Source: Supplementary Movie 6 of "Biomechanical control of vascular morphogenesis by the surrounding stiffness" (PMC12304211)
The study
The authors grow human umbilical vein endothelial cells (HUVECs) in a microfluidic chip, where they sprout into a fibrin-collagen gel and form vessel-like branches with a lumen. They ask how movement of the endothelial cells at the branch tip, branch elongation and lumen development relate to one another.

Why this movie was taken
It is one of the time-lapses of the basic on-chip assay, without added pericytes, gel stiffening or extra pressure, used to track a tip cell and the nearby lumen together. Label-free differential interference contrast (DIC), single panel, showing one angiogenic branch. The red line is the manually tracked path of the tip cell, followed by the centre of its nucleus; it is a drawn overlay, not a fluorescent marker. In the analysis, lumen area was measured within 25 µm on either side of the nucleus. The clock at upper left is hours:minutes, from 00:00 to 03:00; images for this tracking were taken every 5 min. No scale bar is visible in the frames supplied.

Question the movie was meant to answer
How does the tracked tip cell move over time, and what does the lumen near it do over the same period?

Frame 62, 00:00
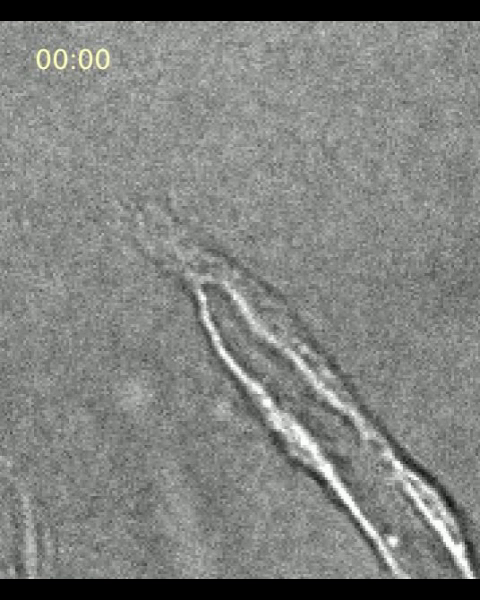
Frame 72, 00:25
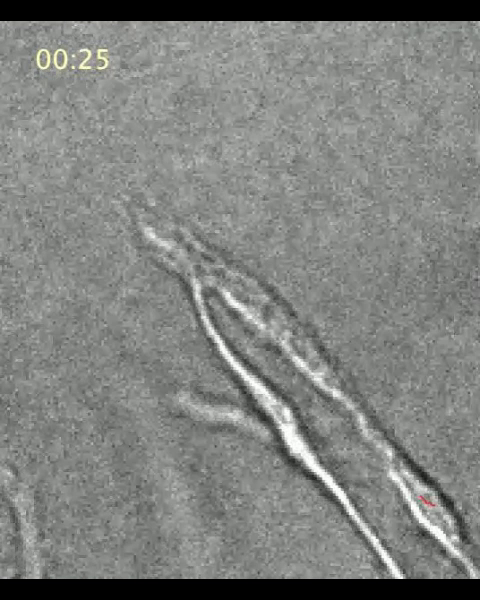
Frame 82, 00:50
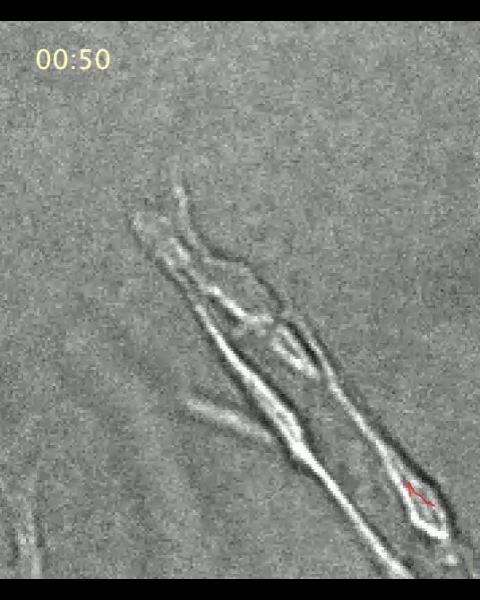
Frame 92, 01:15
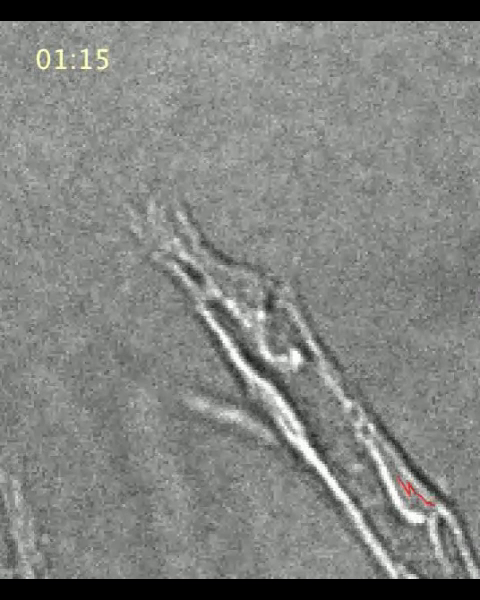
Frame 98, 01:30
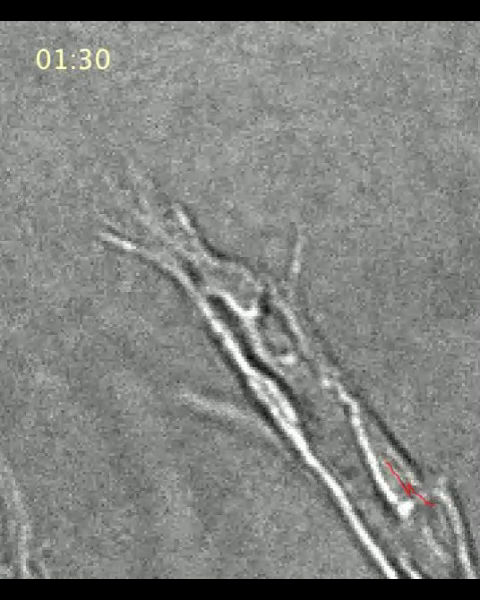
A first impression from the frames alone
The branch front turns from an open tube into a crowded cord while cells and protrusions advance. Seen: at 00:00 two smooth inner edges enclose a clear cavity almost to the front. The front cell's rear body then fills part of it, the opposite wall body swells in, and the tracked bulge arrives. By 03:00 this stretch holds several nearly parallel cell edges with only slits between them, and the wide cavity starts behind the tracked cell's rear. Over the same period the front protrusions reach farther into the gel. Inference: tipward cell crowding can close an existing distal lumen, so the wide lumen's front in effect falls back while the branch advances. This goes beyond the narrowing beside one nucleus. One focal plane cannot show whether the cavity moved above or below it.

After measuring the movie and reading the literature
Advancing cells crowd and narrow a sprout's lumen
In one growing vessel sprout, the hollow near the tip narrowed to slits as cell bodies moved forward and it opened again at some places behind them; that the cells cause the narrowing fits the pictures but was not tested.

The deciding test, a labelled z-stack with luminal dye, cannot be run on this movie, so cause is inference. What follows is one branch; none of five other movies, compared by eye, clearly repeats it.

Seen: the sprout begins as a tube with a clear cavity almost to its front. Over three hours the front half fills with cell edges while protrusions reach farther into the gel. All three front stretches end narrower than they began; at 69-84 um along the branch the gap falls from 8.5 to 3.2 um at 100 minutes and ends at 6.6 um. 'Cord' overstates it, since slits of about 4-7 um remain.

Farther back the gap recovers. At 25-39 um it drops from 12.1 to 9.1 um as the tracked bulge passes, then returns to 12.3 um; kymographs show the narrowing moving with the bulge. In two of four stretches the outer tube does not shrink as the gap falls: at 39-54 um it stays 20.8-22.5 um while the gap goes from 13.3 to 8.1 um. This fits cell bodies filling the tube rather than the tube being squeezed, and I give it about 58%.

Several measurements speak against it. At 54-69 um the outer width falls by 2.3 um while the gap falls by 3.2 um, so much of that narrowing could be the tube itself. In the second half the gap 30 um ahead of the nucleus (5.2 um) is narrower than beside it (7.0 um), so some of the pattern is a cell entering a tapering tube. The rearmost stretch narrows late, from 14.3 to 10.5 um, after the tracked cell has gone. Edge counts at 64-84 um barely rise.

The claim that the lumen front falls back depends on definition. With a 9 um cut-off it goes from 73 to 40 um and then 47 um; with 6 um it does not retreat. The tip advances from 121 to at least 140 um. The wide lumen lags; closure is not shown. An off-centre lumen outside the focal plane is not excluded, although the left wall stays sharp.

The core is in the paper: Fig. 1g plots falling lumen area ahead of and behind this nucleus during steady advance, and the text says 'instead narrowing'. What is left is the partial reopening behind cells and the several bodies sharing the front. Reversible lumen loss beside a dividing cell and cells overtaking in branches are known. If cell bodies do fill the tube, part of the paper's inverse relationship between lumen size and cell advance would be the cell itself.

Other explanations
1. The front lumen lies above or below the focal plane: about 22% as main cause, untestable here. For: the outer right edge at the front is faint throughout. Against: left-wall sharpness at 74-91 um is kept (20.3 to 25.7), and the rear cavity stays crisp. A tilted or off-centre lumen is not excluded.
2. The tube itself narrows or loses fluid: about 15%. For: outer width falls 22.1 to 19.8 um at 54-69 um, and the rearmost gap falls 14.3 to 10.5 um late. Against: no outer shrinkage at 39-54 um while the gap lost 5 um, and reopening at 25-39 um.
3. The paper's caption reading, lumen extending without circumferential expansion: compatible with the slits and the 6 um threshold result; it describes the outcome rather than a competing cause.
4. Drift or display artefact: about 3%. The gap changes differ by place in a travelling pattern. Drift was not cleanly measured, because whole-frame registration followed the moving branch.

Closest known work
Nearest: PMC12304211 (source, opened): same movie, lumen narrowing near a steadily advancing tip cell. Left as new: a fixed-position view of the front, partial reopening behind moving cell bodies, and outer width in places unchanged, in one branch.
PMC4610218 (opened, passages): in zebrafish unicellular tubes the lumen beside the nucleus shrinks during mitotic rounding and returns afterwards. Same: reversible local loss of lumen tied to a cell body. Differs: division, not migration; in multicellular vessels the lumen stayed open.
PMC6594931 (opened, passages): cells overtake and mix in elongating branches. Same: tipward cell traffic. Differs: tip region without a lumen.
PMC9098626 (opened, passages): intraluminal pressure suppresses elongation in an on-chip HUVEC system. Differs: imposed pressure, no crowding.
PMC4401649 (search abstract only): lumen collapse with cell rearrangement in vessel pruning. Differs: regression.

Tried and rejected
Whole-frame registration for drift: follows the branch and jumps. Edge counts as a crowding index: little change at 64-84 um, mixed with protrusions at the front. First outer-edge detector: saturated at its search limits, replaced by darkest-halo position, which is noisy near the front. A constant outer width along the whole branch, claimed in my first draft: dropped, since 54-69 um shrank by 2.3 um. Retreat of the lumen front as a firm result: threshold-dependent. Repeats in five movies: none clear.

